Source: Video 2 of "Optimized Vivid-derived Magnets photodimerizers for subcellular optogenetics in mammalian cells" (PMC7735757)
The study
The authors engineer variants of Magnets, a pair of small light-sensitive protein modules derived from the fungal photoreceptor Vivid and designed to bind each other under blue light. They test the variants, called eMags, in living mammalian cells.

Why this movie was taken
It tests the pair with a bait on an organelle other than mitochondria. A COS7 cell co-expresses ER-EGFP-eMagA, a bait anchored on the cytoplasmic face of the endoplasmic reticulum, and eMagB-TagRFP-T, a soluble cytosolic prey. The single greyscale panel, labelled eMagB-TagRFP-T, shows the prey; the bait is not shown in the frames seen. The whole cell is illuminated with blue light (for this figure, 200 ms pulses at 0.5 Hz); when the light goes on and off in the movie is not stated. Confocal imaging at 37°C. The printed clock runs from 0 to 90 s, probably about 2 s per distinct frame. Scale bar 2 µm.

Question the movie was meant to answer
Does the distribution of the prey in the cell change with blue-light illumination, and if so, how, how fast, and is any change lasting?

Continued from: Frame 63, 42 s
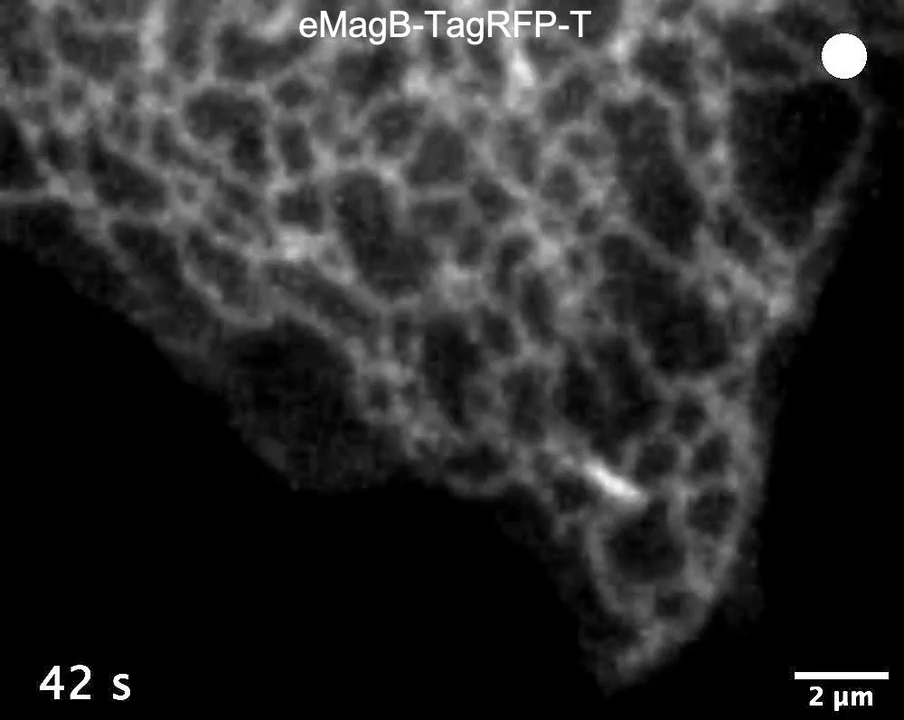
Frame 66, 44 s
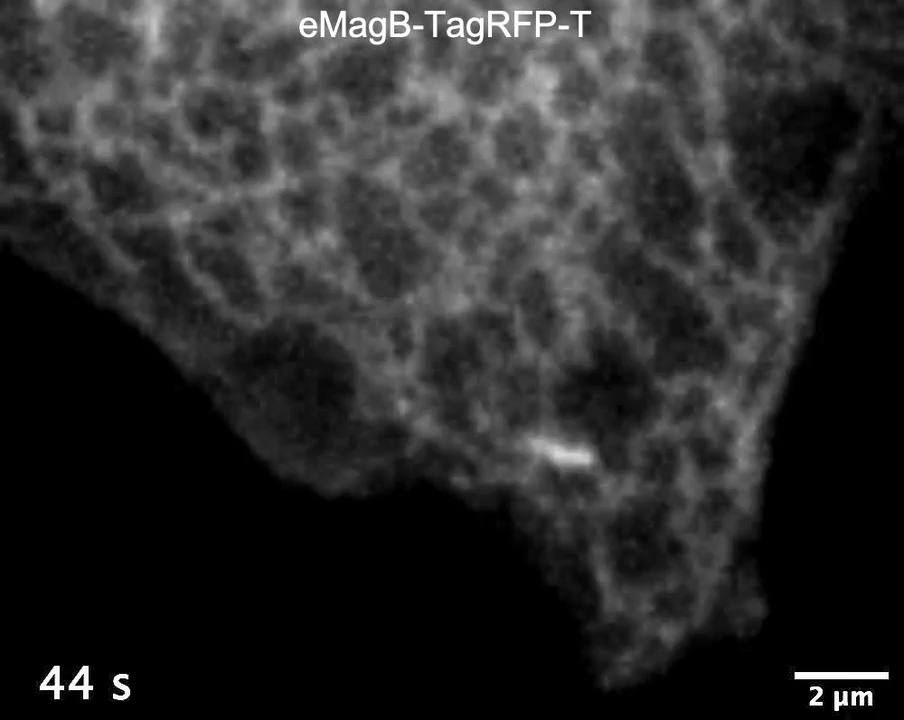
The ER has probably begun to release its prey: the illumination mark is gone at 44 s, implying that blue light has stopped, and the eMagB coat is losing contrast. Tubules look dimmer and less distinct, while haze rises in many gaps and the ER-poor margin brightens, including the small bulge beside the protrusion. Prey returning to cytosol explains that margin gain better than focus drift alone, although drift may add to the blur. As pairs lose their photoactivated state and separate, there are no new pulses to renew them. The network is still recognisable, so release is partial; dark reversion looks slower than capture, which took less than one frame interval.

The prey-rich band shifts about 1 µm and turns nearly parallel to the adjoining gap's edge, yet stays bright. That weakens my earlier view of it as anchored at one junction. Together with its presence before illumination, this suggests a mobile structure that holds prey partly independently of light, perhaps an aggregate or another organelle riding along the ER.

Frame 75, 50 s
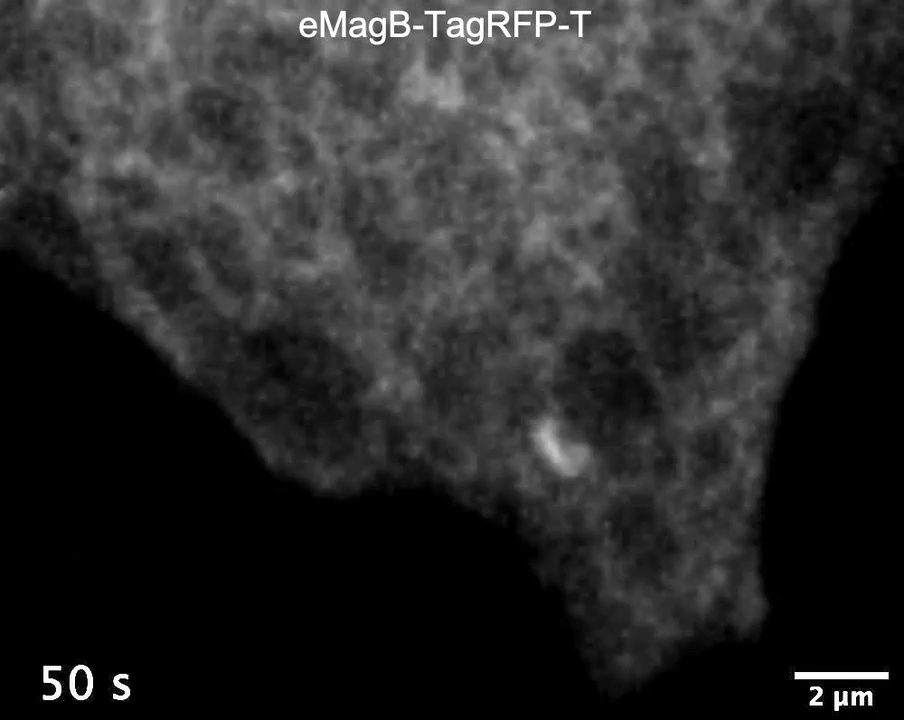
The ER is steadily losing its eMagB coat as the dark-reverting pairs come apart. Tubules can still be followed at 46 s, are broken and hazy by 48 s, and by 50 s survive mainly as scattered strands in the central and left lamella, with network contrast down to about half its level under illumination. Meanwhile cytosol fills many of the small polygons, and the protrusion and ER-poor margin regain diffuse signal. A lateral edge and the prey-rich band stay fairly sharp, so focus drift alone is unlikely to explain the lost network: the prey has left the membrane rather than the ER coming apart.

Release is graded over several seconds, unlike the capture, most of which fitted within one frame. Diffusion should be equally quick both ways, so the likely limit is thermal decay of the photoactivated state and separation of each pair. Of the larger dim areas that remain, the one above the band resembles its state before illumination. The one along the left margin does not: it was initially as filled as its surroundings, so cytosol has probably been displaced from it since.

The band bends into a hook by 50 s without dispersing, but its brightness above the surroundings is lower than under light. It is a flexible structure, and part of its prey was probably held by light.

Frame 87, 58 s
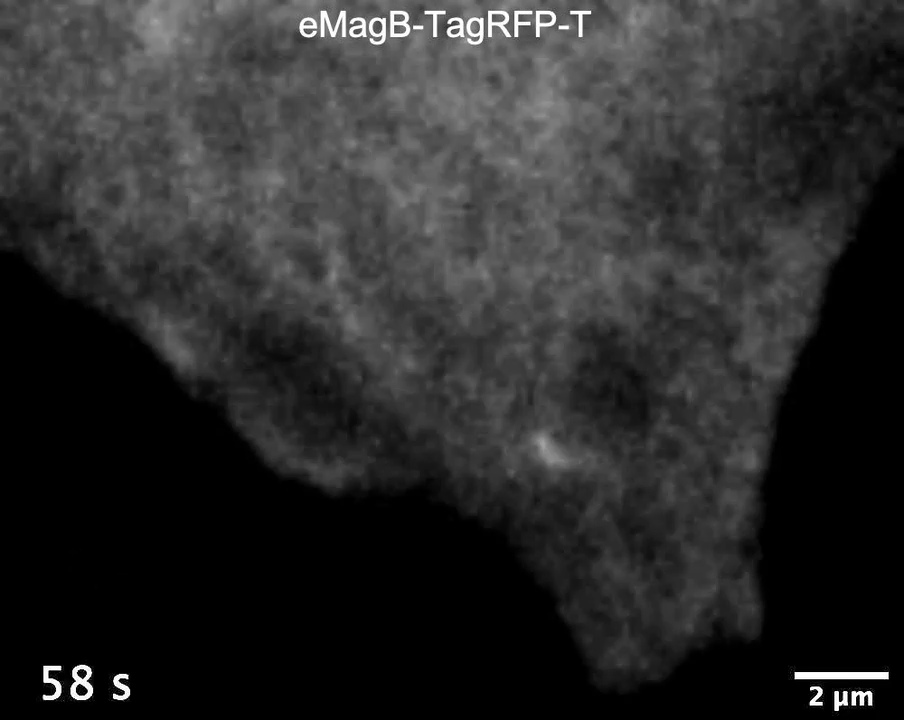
Most of the prey has now returned to the cytosol as the dark-reverting pairs keep separating. Broken ER strands still carry eMagB at 52 to 54 s and blur into haze by 56 s; by 58 s the lamella is largely diffuse, with faint strands in its left and central parts and about a quarter of the illuminated network contrast left. Recruitment is therefore reversible: contrast halves within about 8 s of the last illuminated frame, whereas most capture fitted within one frame. That asymmetry fits slow decay of the photoactivated state. In HeLa cells with a plasma-membrane bait, eMags also released more slowly than they bound, with half-times of about 19 and 4 s (PMC10393062).

Broad dim patches remain above the prey-rich band and along the left margin. Since freed prey has not filled them, they are probably thin or contain organelles that exclude cytosol. The left one was not dim at the start, so it has developed during the recording.

The band has lost roughly half of its brightness above the surroundings and shortens to a small streak at 58 s. Some of its extra prey was probably light-recruited, on top of a persistent core, although tilt or focus may contribute.

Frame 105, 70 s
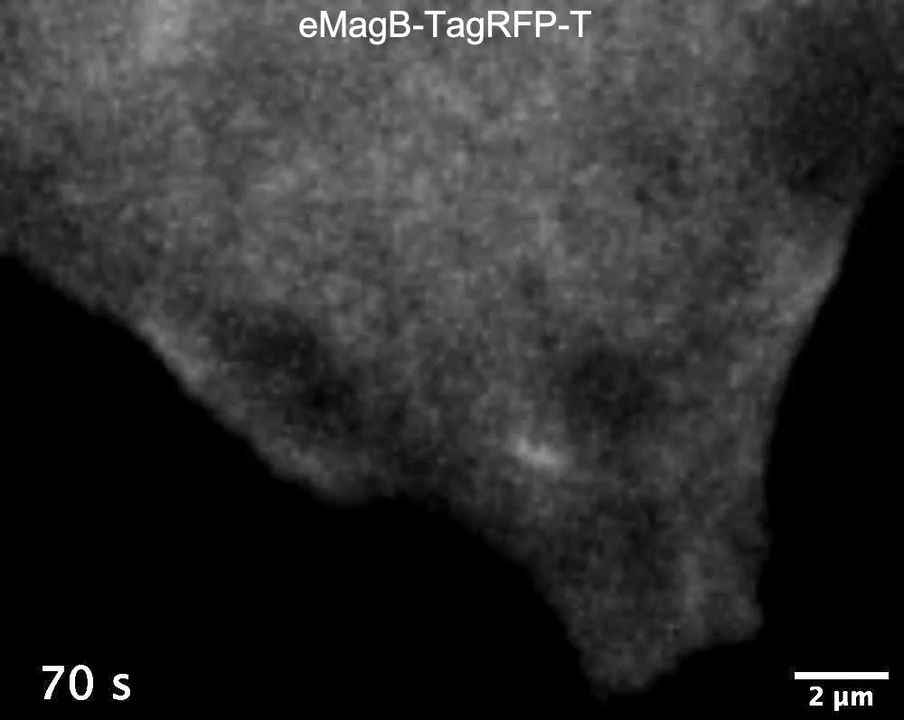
EMagB is back to behaving as a free cytosolic protein, and the system has settled into its dark state. The faint strands that still crossed the left and central lamella at 58 s fade into even mottling, with network contrast falling into its pre-illumination range by about 64 to 68 s, probably as the last pairs separate. Up to 70 s no network reappears. One bout of light therefore leaves no visible lasting recruitment to the ER, although a small bound fraction could hide beneath the cytosolic pool.

The cytosolic pattern is not identical to the start: the central lamella is somewhat brighter, while a patch along the left margin holds only about half its initial signal. The dim patches persist in a cytosol that mixes quickly, so they mark places where there is less cytosol, not places prey has yet to reach; the left one began dimming before the light came on, which argues against retained prey as its cause.

The streak bends into a hook by 66 s and straightens again by 70 s, with no progressive fading. That supports a flexible core whose prey does not depend on ongoing light, though its identity remains unknown.

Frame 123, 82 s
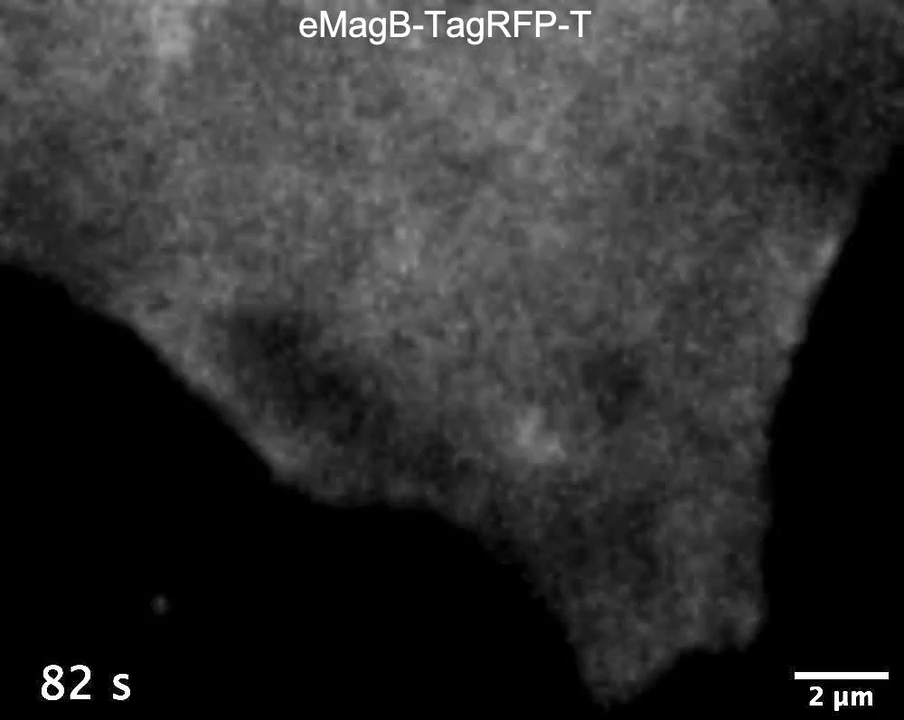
The pair stays in its dark state: eMagB remains a diffuse cytosolic protein up to 82 s, about 38 s after the light apparently stopped, and no ER network reappears. Imaging of TagRFP-T has presumably continued throughout without bringing the prey back, which again argues that it does not visibly activate the Magnets. The cytosolic signal does not fall but rises by a few percent, so the released prey appears to remain in a free, mobile pool; the rise could come from probe recovery, slight thickening or focus. Whether that pool can be recruited a second time is not tested here.

The dim patches above the streak and along the left margin persist. The one above the streak widens and narrows from frame to frame, as expected if a moving organelle or a local change in thickness displaces cytosol.

The streak is crisp at 72 s, then varies between a compact spot and a shorter, hazier patch. Tilt or focus could explain this, but it may also be slowly losing prey, so its independence of light is uncertain.

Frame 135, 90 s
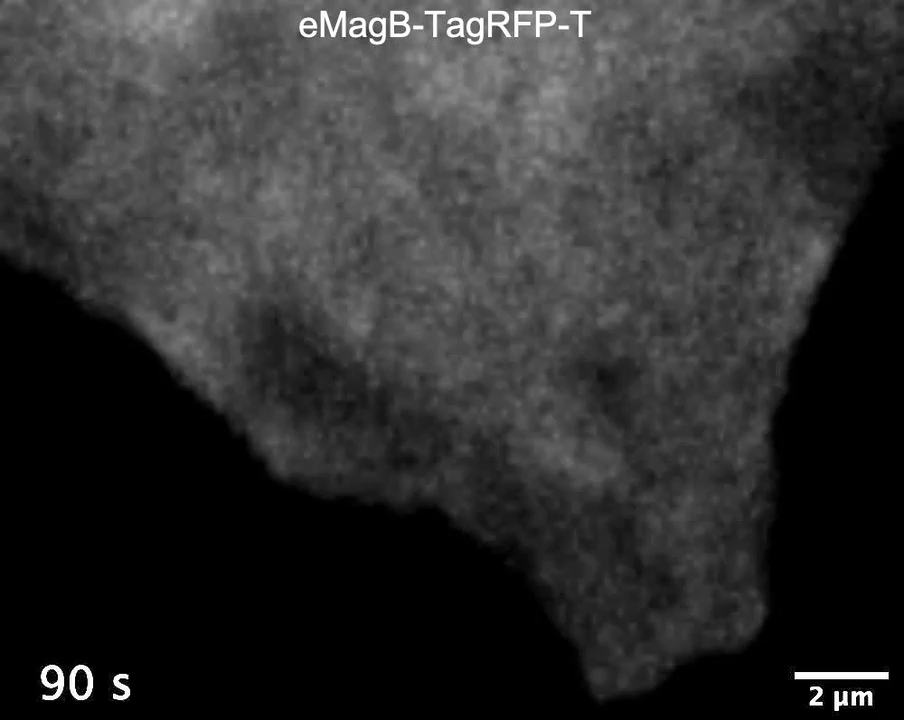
The pair remains in its dark state to the end of the movie: eMagB stays diffuse through the lamella and protrusion at 90 s, with no ER network returning about 46 s after the light apparently stopped. The dim patches also persist, fitting local displacement of cytosol rather than incomplete refilling by freed prey.

The streak is again a compact, bright bar at 84 s, then fades to an oblique smear and by 90 s is a broad, faint patch, about as weak as before illumination. Such swings suggest a structure tilting or leaving focus, but its successive peaks have also declined since 72 s, so slow loss of light-recruited prey cannot be excluded.

Overall, the ER captures most of its prey within one 2 s frame and reaches a plateau a few seconds later, holds it for about 28 s of apparent illumination, then releases it: network contrast halves in about 8 s and is back in its initial range some 20 to 25 s after the light stops. That slower release probably reflects dark reversion of the Magnets, and the recruitment leaves no visible lasting binding to the ER. A single cycle cannot show whether the switch works repeatedly.

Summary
EMagA sits on the cytosolic face of the ER, and soluble eMagB-TagRFP-T can bind it once blue light switches the Vivid-derived domains into their pairing state. From 0 to 12 s, eMagB fills the cytosol without a reticular pattern. At 14 s, as the illumination disc appears, it outlines ER tubules and junctions across the lamella while the cytosol between them dims. Because the network already existed, diffusion, photoswitching and most of the binding must together fit within about one 2 s frame; about 85% of the final network contrast is present in that frame and the rest follows by about 20 s.

The coat then stays at a plateau until 42 s, probably because repeated pulses renew pairs as others separate, and the ER keeps remodelling beneath it. The disc is gone at 44 s and the coat loses contrast. About half remains at 50 s and a quarter at 58 s, and eMagB is diffuse again by about 64–68 s, as it stays to 90 s. Release is slower than capture, probably because thermal reversion of the photoactivated state limits it.

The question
Yes: the prey moves from cytosol to ER and back again. The 12 and 14 s frames bracket most recruitment within about 2 s; 18 and 34 s show it maintained; 44, 50 and 58 s show graded loss, halving in about 8 s and complete within some 20–25 s; and 68–90 s show no visible lasting binding. The movie answers clearly for the direction, speed and reversibility of the change in this cell.

It answers only partly for cause and kinetics. Light timing is read from the disc, although in the companion mitochondrial movie the same mark lasts about 60 s, as stated for its light, and in the companion local-illumination movie prey gathers only around the lit spot. The bait is not shown, and there is no bait-free or light-insensitive control. Overall signal falls before the light, jumps by about 14% at onset and rises again late, so absolute brightness is a poor measure of binding. Faint residual binding could hide beneath the cytosolic pool, and one cycle does not test repeatability.

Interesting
First, a small prey-rich structure precedes illumination, brightens strongly with recruitment, shifts by about 1.3 µm as the light stops, loses roughly half its excess during release, and outlasts the ER coat (0, 18, 44, 58 s), becoming a faint patch by 90 s. It could be a bait-rich ER site, an aggregate or another organelle. I am confident that it persists but not of its identity. Imaging the bait, organelle markers and cells without bait, plus photobleaching, would separate these.

Second, coated ER still rearranges within seconds: a tubule divides a rounded gap at 26 s and the crossing is broken by 30 s. Coating evidently does not freeze the network, though a change in remodelling rate is possible. Comparing an independent ER marker with and without recruitment, and with nocodazole, would test this.

Third, a patch along the left margin, initially filled, starts dimming before the light, falls to about a fifth of its initial signal by 40 s and recovers only to about half (0, 12, 40, 90 s). Capture of free prey explains part of this, since it partly recovers on release, but its early start and persistence suggest that cytosol there thinned or was displaced by an organelle. I am moderately sure; a volume-filling dye, z-stacks and organelle markers would tell.

